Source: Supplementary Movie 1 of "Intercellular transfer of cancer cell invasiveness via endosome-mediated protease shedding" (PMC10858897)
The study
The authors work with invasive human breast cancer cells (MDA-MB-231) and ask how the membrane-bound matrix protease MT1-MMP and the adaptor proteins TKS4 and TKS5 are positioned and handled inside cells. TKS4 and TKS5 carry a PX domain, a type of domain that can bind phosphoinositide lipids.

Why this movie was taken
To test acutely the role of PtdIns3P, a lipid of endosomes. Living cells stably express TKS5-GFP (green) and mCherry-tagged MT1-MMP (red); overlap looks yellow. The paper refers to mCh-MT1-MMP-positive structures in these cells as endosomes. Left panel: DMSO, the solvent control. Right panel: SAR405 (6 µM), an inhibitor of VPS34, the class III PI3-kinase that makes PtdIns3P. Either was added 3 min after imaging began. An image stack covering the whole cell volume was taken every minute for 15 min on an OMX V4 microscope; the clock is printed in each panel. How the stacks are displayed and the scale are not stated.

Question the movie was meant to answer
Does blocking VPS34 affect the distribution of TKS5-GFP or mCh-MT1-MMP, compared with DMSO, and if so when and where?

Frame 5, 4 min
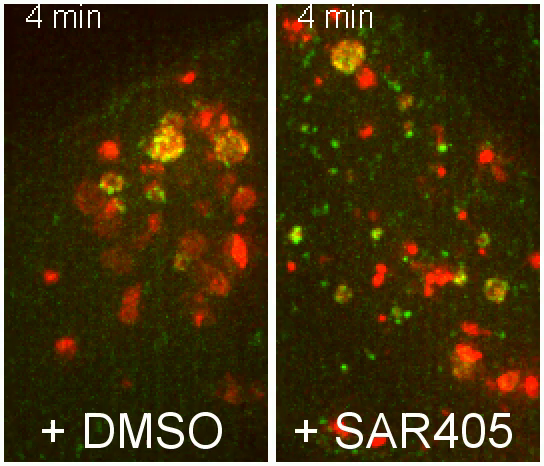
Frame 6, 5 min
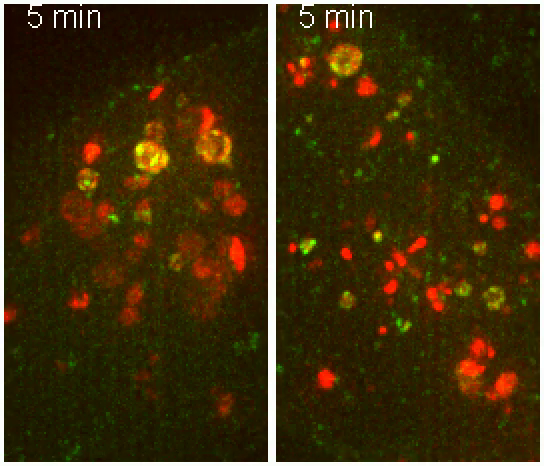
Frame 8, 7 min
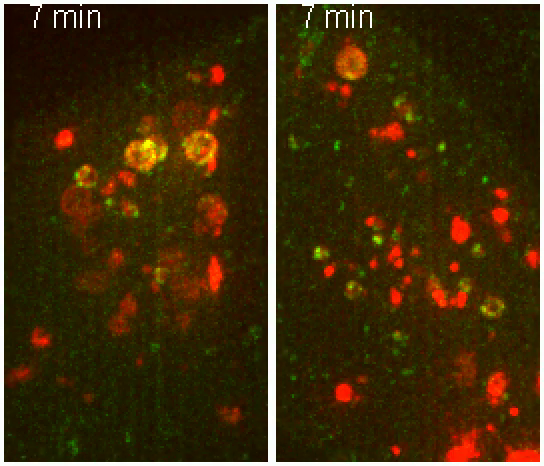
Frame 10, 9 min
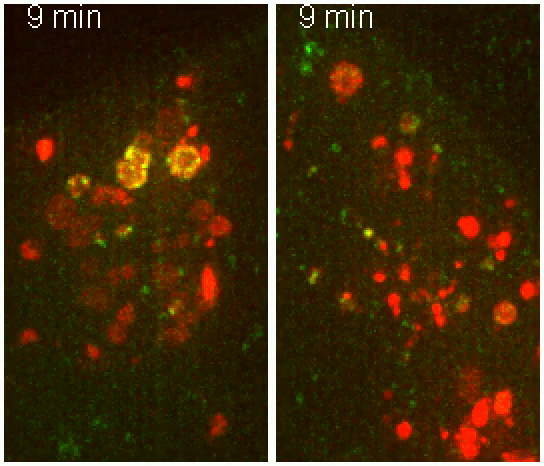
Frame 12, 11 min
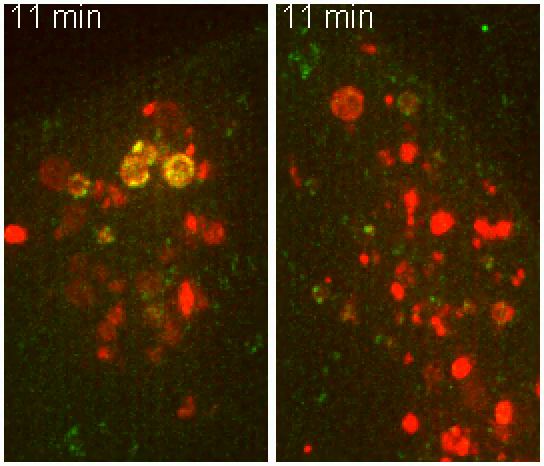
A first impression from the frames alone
One-minute jump in MT1-MMP on a ring endosome suggests fusion of an MT1-MMP carrier during VPS34 inhibition. Seen: a bright compact carrier lies against the ring at 8 min. At 9 min it is gone, and the ring has about 2.5 times as much MT1-MMP, spread around the membrane and mostly kept to 15 min. TKS5 barely falls in that minute. Inference: membrane fusion delivered protease although VPS34 was blocked and the coat was already reduced. Coat loss might even permit fusion, but one event cannot show this.

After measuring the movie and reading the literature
One endosome gains protease after touching a carrier
In one drug-treated cancer cell, one compact carrier full of the protease MT1-MMP touched one endosome and was gone a minute later, leaving that endosome with about twice as much protease, which most likely was a membrane-fusion event but says nothing about what the drug does to fusion.

What could not be tested comes first. Membrane continuity needs faster, z-resolved imaging. Any effect of the drug on fusion needs rates per contact in both conditions; my automated contact and vanishing counts both failed their checks. Movie 2 lacks the MT1-MMP channel, so repetition is untestable.

What is seen is one event on one endosome in one SAR405-treated cell. A ring about 22 px across, under a micrometre by the 2 µm bar of Supplementary Fig. 4c (rough), carries TKS5 and MT1-MMP. TKS5 falls steadily after the drug. At 8 min a compact, bright MT1-MMP carrier touches its upper-left edge. At 9 min no carrier is beside it and the ring is much redder.

The reader's observation holds. MT1-MMP was flat (52, 53, 51), jumped to 118, then declined to 78 by 15 min. Away from the carrier it rose from 63 to 141 while TKS5 stayed at 36.9 and 36.0. The jump survives changes in centring and disc size. None of 60 steps on four other rings exceeded 1.41x, and the panel did not brighten.

Fusion, full or transient, is the best explanation, at about 80%. Laying the carrier over the earlier ring at every offset never gives a median above 74 or more than four of eight brightened sectors, against 121 and seven in the real frame. The ring's gain is of the same order as the carrier's clipped signal. Smaller spots that later touched the ring transferred nothing visible.

Several results cut the other way. The ring did not stay larger. A third of the gained peak signal faded. An unexplained compact spot lies 50 px away at 9 min. Bright carriers also disappear elsewhere: 3 of 25 in the control and 3 of 66 in the treated cell, so disappearance alone proves little.

The wider reading is not supported. TKS5 on the ring was about a third of its start and PtdIns3P was not imaged. One event gives no rate, and coat loss permitting fusion is speculation.

The passages read of the source paper do not describe this; Supplementary Fig. 4c shows these frames unmarked. The nearest paper I opened, PMC8946653, already concludes that endosome fusion continues under VPS34 inhibition, using transferrin. Contact-linked cargo transfer is also known, and one study points partly the other way. What is left as new is a single candidate example with MT1-MMP: real, but of modest interest.

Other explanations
1. Carrier over or under the ring in projection: about 6%. Simulated overlay falls short (median 74 against 121; 4 against 7 sectors) and the rise lasts 7 frames. Brief rises in frames 3 and 5 fell back to 45 by frame 6. The filled centre in frame 10 could still include some overlap. A second, unseen body travelling with the ring is not excluded.
2. Carrier left and another source filled the ring: about 7%. A compact spot at (500,254), 76 px, sum 19.4k, has no clear predecessor in frame 10. For it: it is unassigned. Against: about 50 px in one minute exceeds the 95th percentile of linked displacements (37 px, a check, from imperfect linking that is biased to short moves), it is dimmer, and the ring's gain would need another source.
3. Ring swapped for another endosome: about 5%. Same size, same TKS5, 10 px shift within its usual range; the small yellow neighbour is separately visible in both frames.
4. Display, exposure, focus or pH artefact: about 2%. No panel-wide step, other rings flat; mCherry is weakly pH-sensitive (established knowledge).
5. Contact alone brightens the ring: disfavoured. Smaller red spots touch the same ring in frames 14 and 15 and lie close in frame 16, with no rise (medians 90, 84, 78).

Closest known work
Nearest, opened: PMC8946653. VPS34-IN1 depletes PtdIns3P; the authors conclude that homotypic fusion of transferrin-loaded endosomes is not affected and propose CORVET keeps fusion capacity after EEA1 loss. Same: endosome fusion continuing under VPS34 block. Differs: inhibitor, cargo, and populations rather than a followed event in the passages read. Left as new: one followed candidate event with MT1-MMP cargo on a TKS5-positive ring under SAR405.
PMC9359993 (opened): cargo transfer between Rab5 vesicles and sorting endosomes by kiss-and-run, seen as intensity changes, worms and HeLa. No VPS34 block or MT1-MMP in the passages read.
PMC10809671 (opened): partly contrary; VPS34-IN1 abolishes PIKfyve-inhibitor-induced early endosome enlargement after hours.
PMC6599030 (opened): MT1-MMP on recycling tubules, WDFY2 lost on SAR405.
PMC8186482 (not opened, abstract): kiss-and-run and full fusion in the late endocytic pathway.

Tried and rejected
Carrier-vanishing rate: 3 of 25 DMSO and 3 of 66 SAR405 carriers lacked a bright successor within 40 px, but the test did not list the carrier in question (a neighbouring blob evidently counted as its successor), so it fails its positive control and is not used to support fusion. It does show that disappearance is not specific. Automated contact count: failed for bright rings because it detects the ring itself; no contact-to-transfer rate. Blob linking: unreliable in crowded areas; used only for typical displacement. Strict conservation of signal: not possible with clipped maximum projections. Possible repeats: a 1.19x step in the large SAR405 ring and 1.41x in the DMSO pair are too small or confounded by overlap. Frame 5 panel means excluded because of overlaid labels.

